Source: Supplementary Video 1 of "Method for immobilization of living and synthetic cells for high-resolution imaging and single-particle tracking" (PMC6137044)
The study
The authors coat glass coverslips with APTES and then glutaraldehyde, which can react with primary amines on a cell surface, and test this as a way to hold yeast, E. coli and giant lipid vesicles still for microscopy.

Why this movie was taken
It is part of the choice of the solution in which budding yeast (Saccharomyces cerevisiae) are put onto the coated glass. Six labelled panels, one attaching solution each: top row MilliQ (pure water), 150 mM sorbitol, 150 mM PEG200; bottom row 75 mM KPi (potassium phosphate), 1 M sorbitol, 75 mM NaCl. Cells are seen in transmitted white light; no fluorescent marker is shown. The methods give one image every 100 ms for 50 frames for these tests, but this file has 80 frames, so its real timing is unsure. No clock or scale bar is printed. The paper does not explain the bright spot near the centre of each panel.

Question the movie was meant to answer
How much, if at all, do the yeast cells move on the coated glass in each attaching solution?

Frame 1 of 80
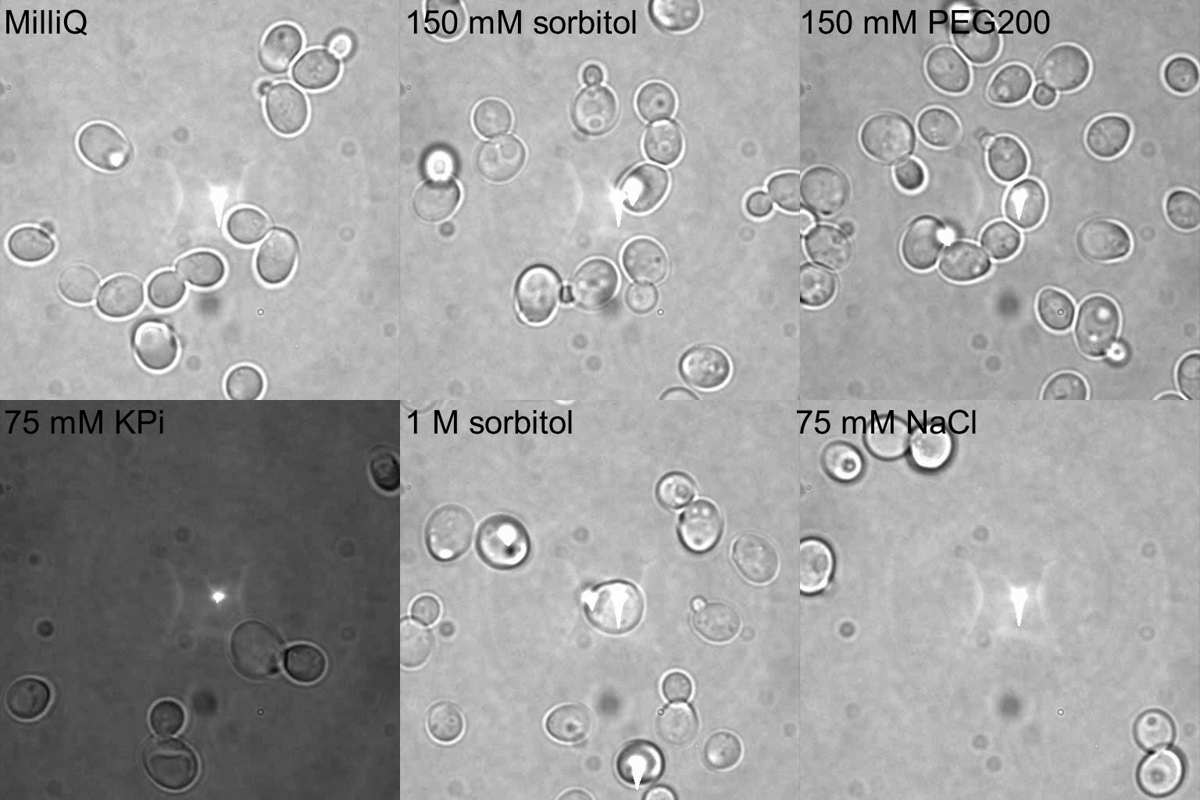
Budding yeast have no means of swimming or crawling, so any shift of a whole cell here would come from thermal jostling, fluid flow or stage drift. What should hold each cell is its wall, a glucan and chitin mesh coated with mannoproteins. Lysine amines on those proteins can react with the glutaraldehyde on the glass, and the negatively charged phosphates of the mannan may also be drawn to leftover APTES amines. Both require close contact, which the attaching solution can alter: salt screens charge, while sorbitol and PEG200 raise osmolarity with almost no ions. Water and 1 M sorbitol also push turgor in opposite directions, and strong sorbitol is known to shrink yeast.

At this moment the cells look intact, round to oval, and many carry small buds or sit as mother-daughter-like pairs, so several contacts may support one unit. Round internal bodies, probably vacuoles, show in some cells. Rim contrast differs between neighbours, most clearly in NaCl and 1 M sorbitol, suggesting that some cells or buds lie at a different height and may touch the glass less. The KPi and NaCl fields hold fewer cells, but one field each cannot establish weaker attachment. A single frame also cannot tell bound cells from merely settled ones; the later frames must do that.

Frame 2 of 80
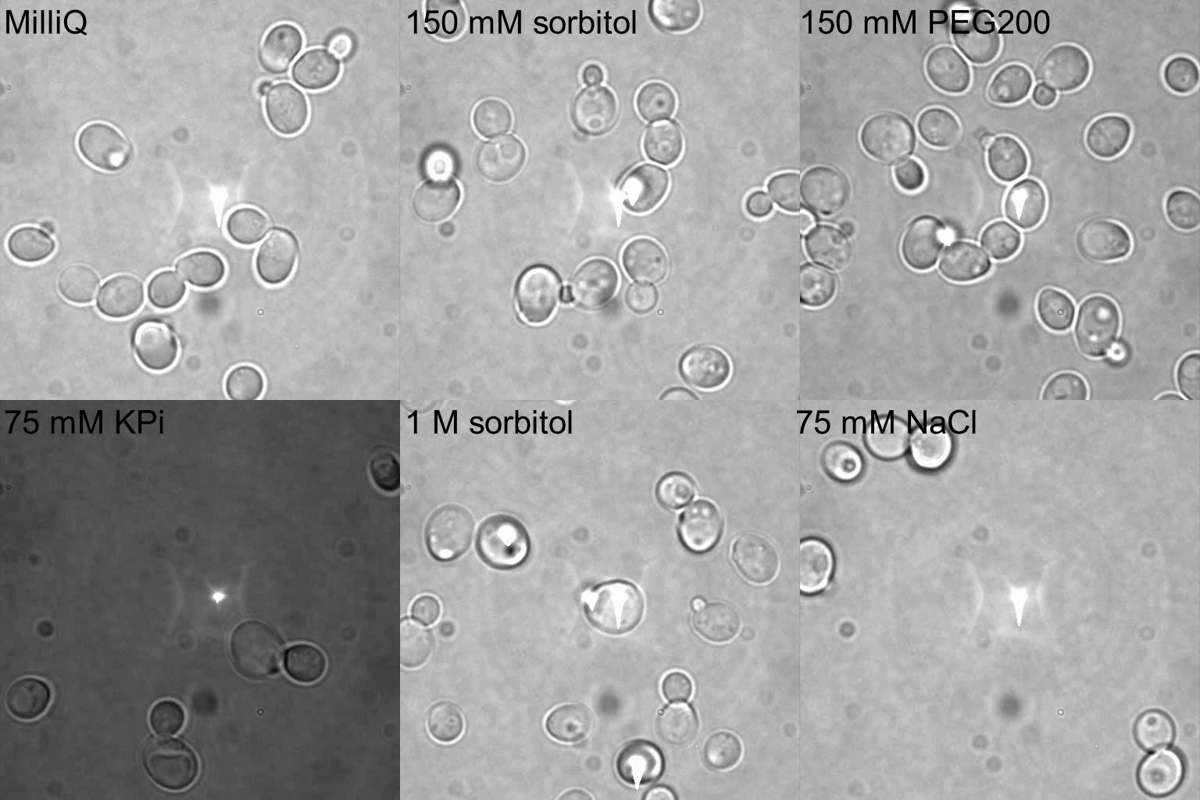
The yeast have had no time to move: frame 2 appears to show the same exposure as frame 1 again, in all six solutions. The methods describe 50 images and this file holds 80 frames, so some frames must be repeats if all 50 are here. If the images are 100 ms apart, each frame then stands for about 60 ms on average. An unchanged bud angle or rim contrast here therefore says nothing about attachment.

The test comes when a new image appears. A loose yeast about 5 µm across settles and is slowed by drag near the glass, but it should still wander somewhat less than a tenth of a micrometre along any direction in 100 ms, between one and two percent of its width. That is small but detectable by comparing outlines carefully. A cell bound to the glass should stay well below it.

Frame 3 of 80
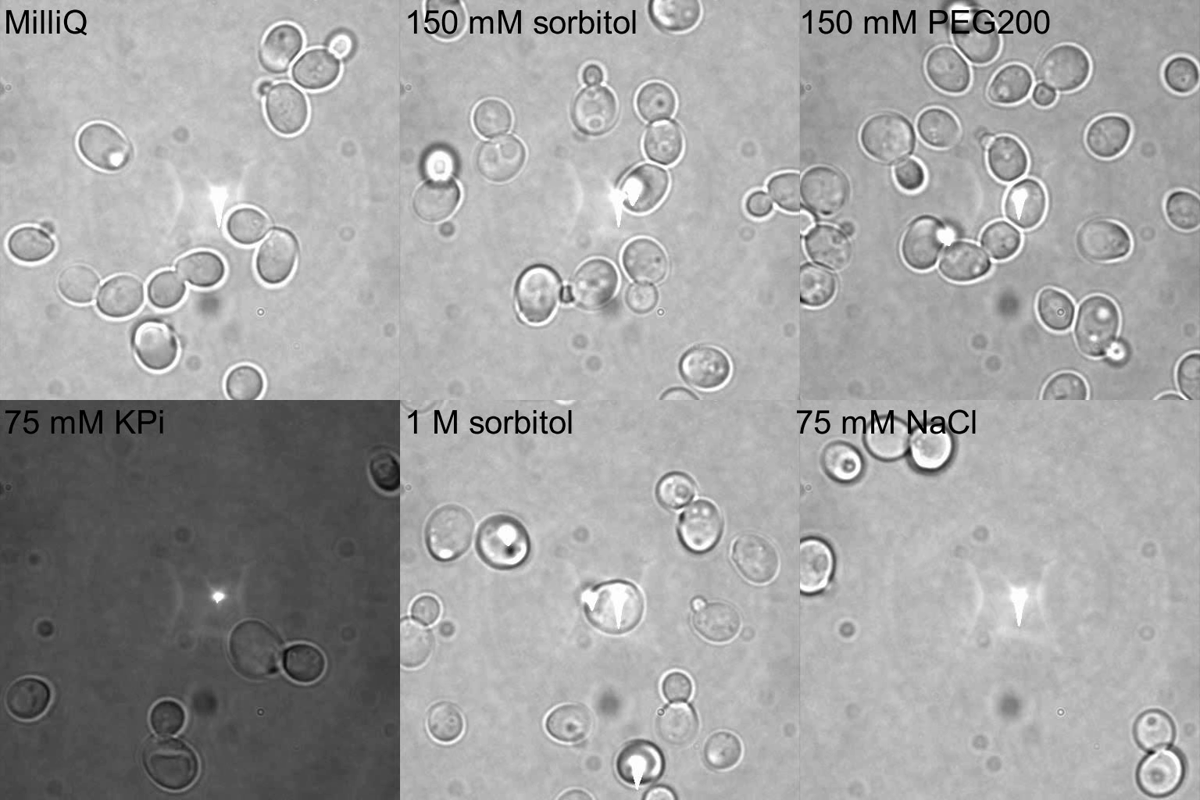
A few yeast already jitter while most stay put. In KPi, the large cell and its smaller partner move together by nearly two percent of a cell width. In NaCl, the pair near the panel's upper edge shifts by about one percent, both partners the same way, while the single cell beside it moves by half that or less. In PEG200, a lone-looking cell cut off by the field's edge shifts by about two percent and may turn by a few degrees. Cells in water and both sorbitol solutions show nothing comparable.

Neighbours in the same field do not share these steps, so stage drift or bulk flow fits poorly and thermal motion of loosely held cells fits well. Steps this small are about what a free yeast near glass should make in 100 ms, so these cells could be unbound or only softly tethered. The KPi partners move as one body, as expected if they are still joined at a bud neck. Phosphate and its potassium ions may have screened the attraction between wall and coating, but movement in salt-free PEG200 shows that screening cannot be the only cause.

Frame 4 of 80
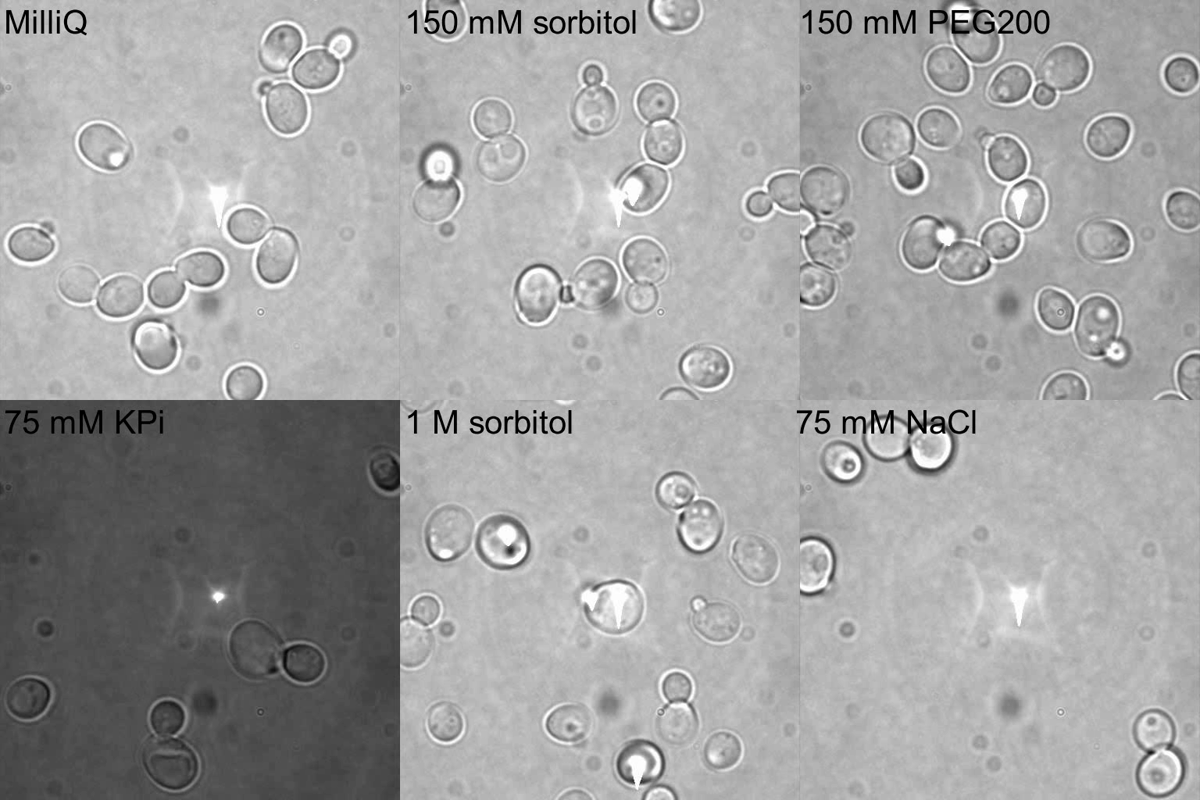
The yeast show nothing new, because this frame appears to repeat the last image in all six solutions. The loose KPi and NaCl pairs and the PEG200 edge cell have therefore neither returned nor drifted further as far as this frame can tell.

Cell outlines are also the same size as at the start, including in water and 1 M sorbitol, where osmotic stress should differ most. In other work, yeast volume dropped immediately after an osmotic upshift with NaCl (PMC3835318), so these cells had probably finished their fast volume change before recording. Only one real interval has passed so far, too short to show slow swelling or shrinkage, but nothing suggests that a change in cell size is what loosens the moving cells.

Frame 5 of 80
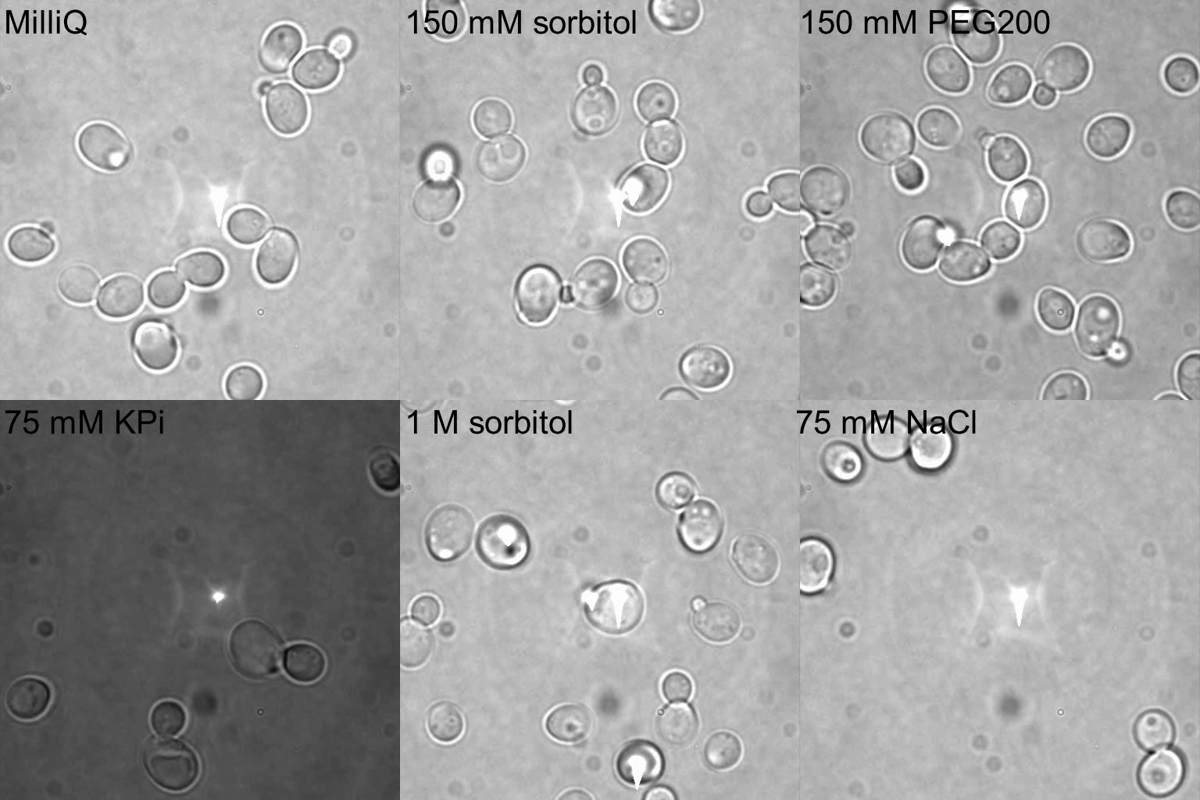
Buds and partners held off the glass now separate the solutions. The small, bright, probably raised partners on larger cells in water and 150 mM sorbitol do not move detectably. The similar bright bud on a large cell in PEG200 jumps by about four percent of its own width, and its mother shifts slightly with it. If the mother rocks on a small contact patch, a bud at its far end should swing furthest, which fits what is seen. The still buds elsewhere imply mothers with firmer or broader contact.

In KPi, the lower pair shifts by about two percent of a cell width, so both complete pairs there have now moved. A brighter cell in the lower NaCl pair also moves by about one percent. The KPi single cell away from both pairs holds its place. These are thermal-sized steps, so they show looseness rather than detachment.

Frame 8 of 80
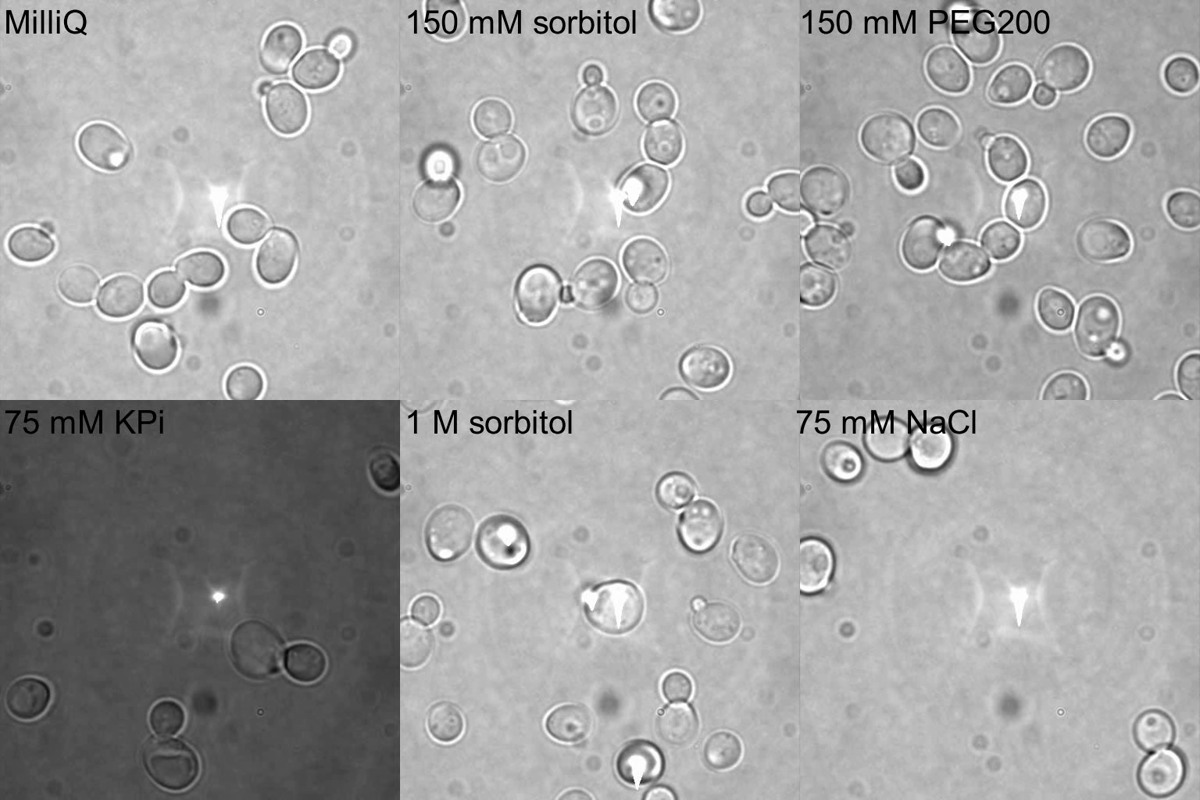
The PEG200 cell at the field's edge is now the loosest yeast in view. It has moved by a few percent of its width and appears to have turned by very roughly 10–15° since the start, although it is cut off and a tilt could mimic part of the turn. In KPi, the smaller cell of the lower pair swings back toward where it began, and the NaCl upper pair's paler cell shifts by about one percent more. These movements reverse or wander rather than follow one direction, as thermal jostling would.

Orientation gives a useful contrast. If images are 100 ms apart, about 0.4 s has passed, and a free 5 µm cell should have turned by 4–5° and wandered 0.15–0.2 µm along any direction. The oval single cells in water and PEG200 have done neither, and the off-centre bright body in the water cell stays at the same pole. Their stillness is far below free jitter, so the glass is probably restraining them, although tight friction under a settled cell could also do this.

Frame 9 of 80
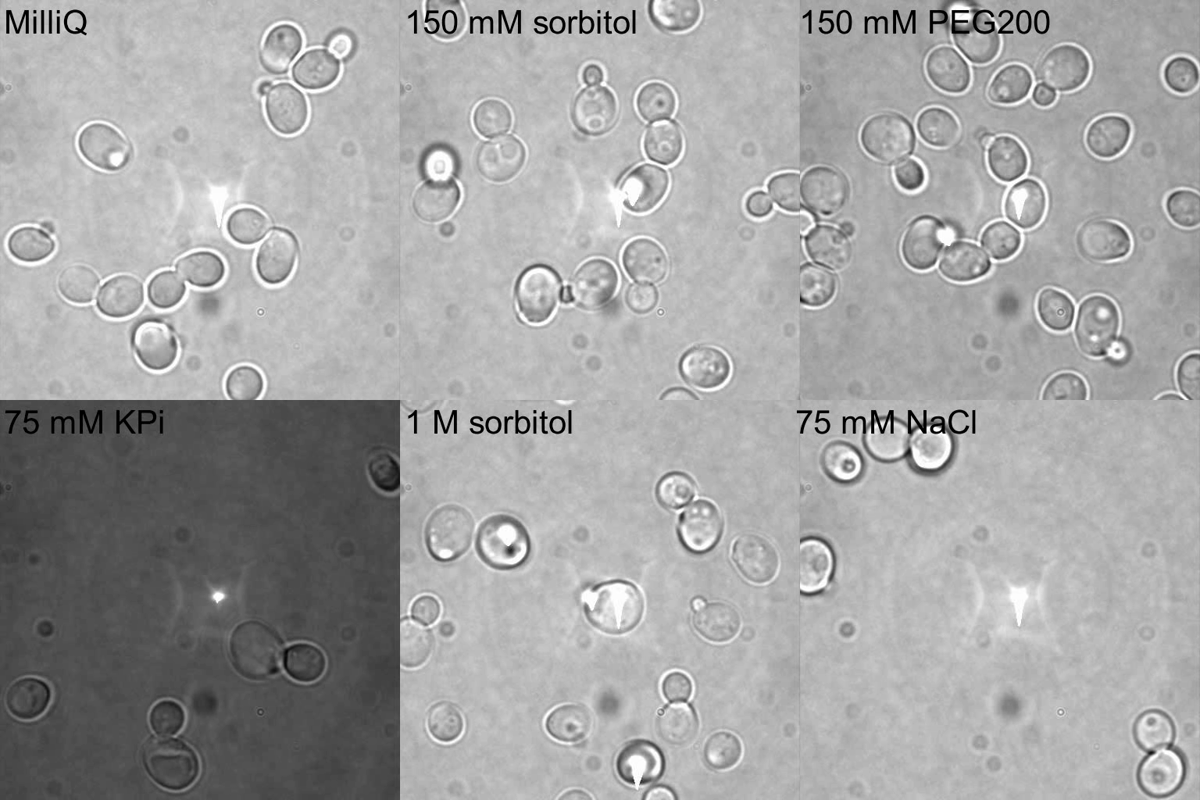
The PEG200 mother cell is rocking and carries its bright bud with it. The bud swings back by four to five percent of its own width while the mother turns by about a degree, so the two probably tilt as one body over a small contact patch. The bud neck seems stiff enough to pass the motion on. The bright bodies inside the mother, perhaps lipid droplets or granules, move with it, so they give no sign of independent transport.

Elsewhere the jitter continues in the same few cells. The PEG200 edge cell moves by about two percent, and in NaCl the brighter cell of the upper pair and in KPi the large cell of the upper pair each move by about one percent. The NaCl lone cell keeps its round body in place, moving by well under one percent. Cells in water and sorbitol barely change. Loose and firm cells lie side by side in one field, so attachment varies from cell to cell as well as, perhaps, between solutions.

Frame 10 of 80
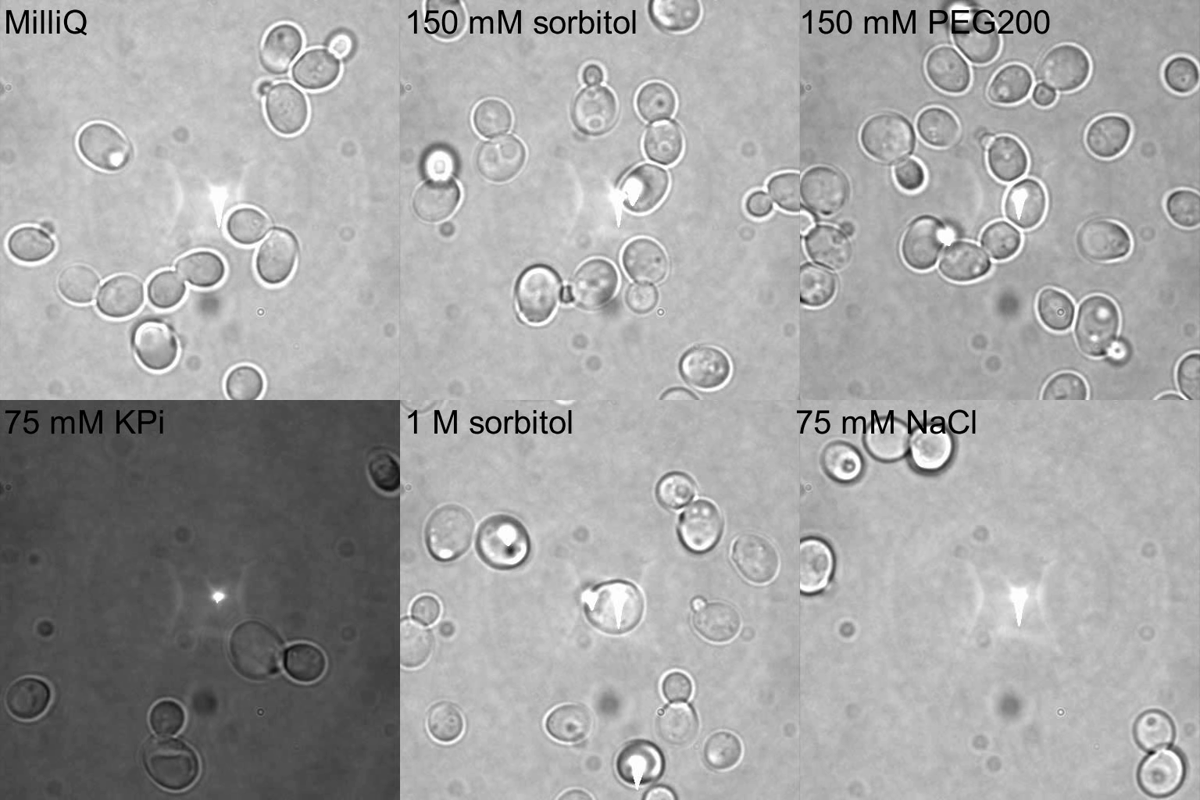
The yeast again show nothing new, because this frame appears to repeat the last image in all six solutions. It does allow a closer look at the cells that have held firm so far. In PEG200, the curved row of touching cells keeps its contacts and angles, and the oval cell lying apart from it keeps its long axis, so crowding by neighbours is not needed to explain stillness. PEG200 is probably too small a polymer to pull cells together by depletion, so the row more likely reflects budding relatives or chance settling.

The small ring in one PEG200 cell recurs at the same place in every panel, so it is probably an optical mark rather than an organelle. Such marks give a fixed reference. The firm cells hold position against them, so stage drift is negligible and the shifts in the loose PEG200, KPi and NaCl cells belong to the cells themselves.

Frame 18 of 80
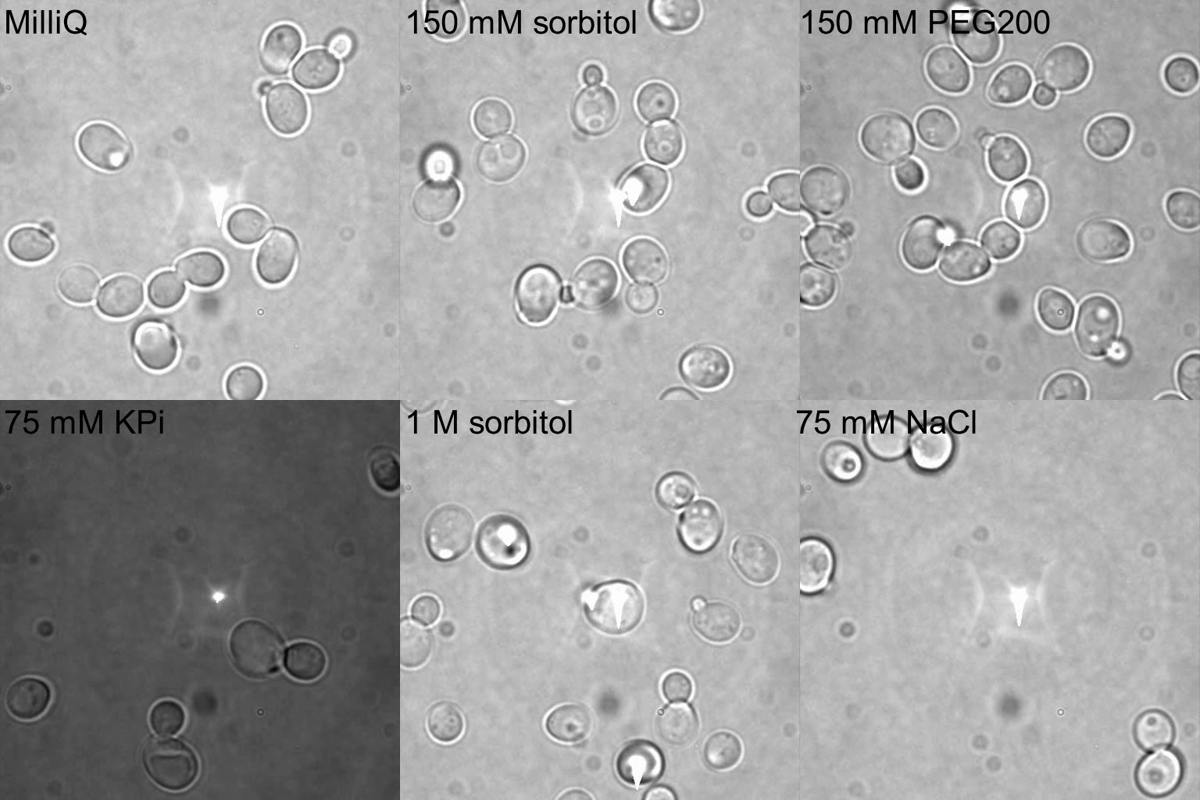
The lower pair in 75 mM NaCl is swinging on its glass contact. Its brighter cell moves sideways by about four percent of its width, while its paler partner stays almost in place and turns by the same few degrees. The pair therefore pivots as one rigid body with the paler cell near the pivot, as if that cell alone is held at a small spot. The upper NaCl pair also shifts by one to two percent, and its brighter cell moves out and then back. The lone cell beside it stays within one percent of its width with its round body in place, so drift or bulk flow does not explain this.

Looseness is not confined to NaCl. The KPi upper pair swings by two to three percent, and three PEG200 cells move by one to two percent, the one at the field's edge turning back by several degrees. Two cells in water tremble by about one percent or less, while both sorbitol fields stay still. Pivoting about a fixed partner favours a narrow or flexible tether over free drift for the lower NaCl pair. Salt screening could have limited its contact, but loose cells in PEG200 and firm ones in NaCl show that salt is not the whole explanation.

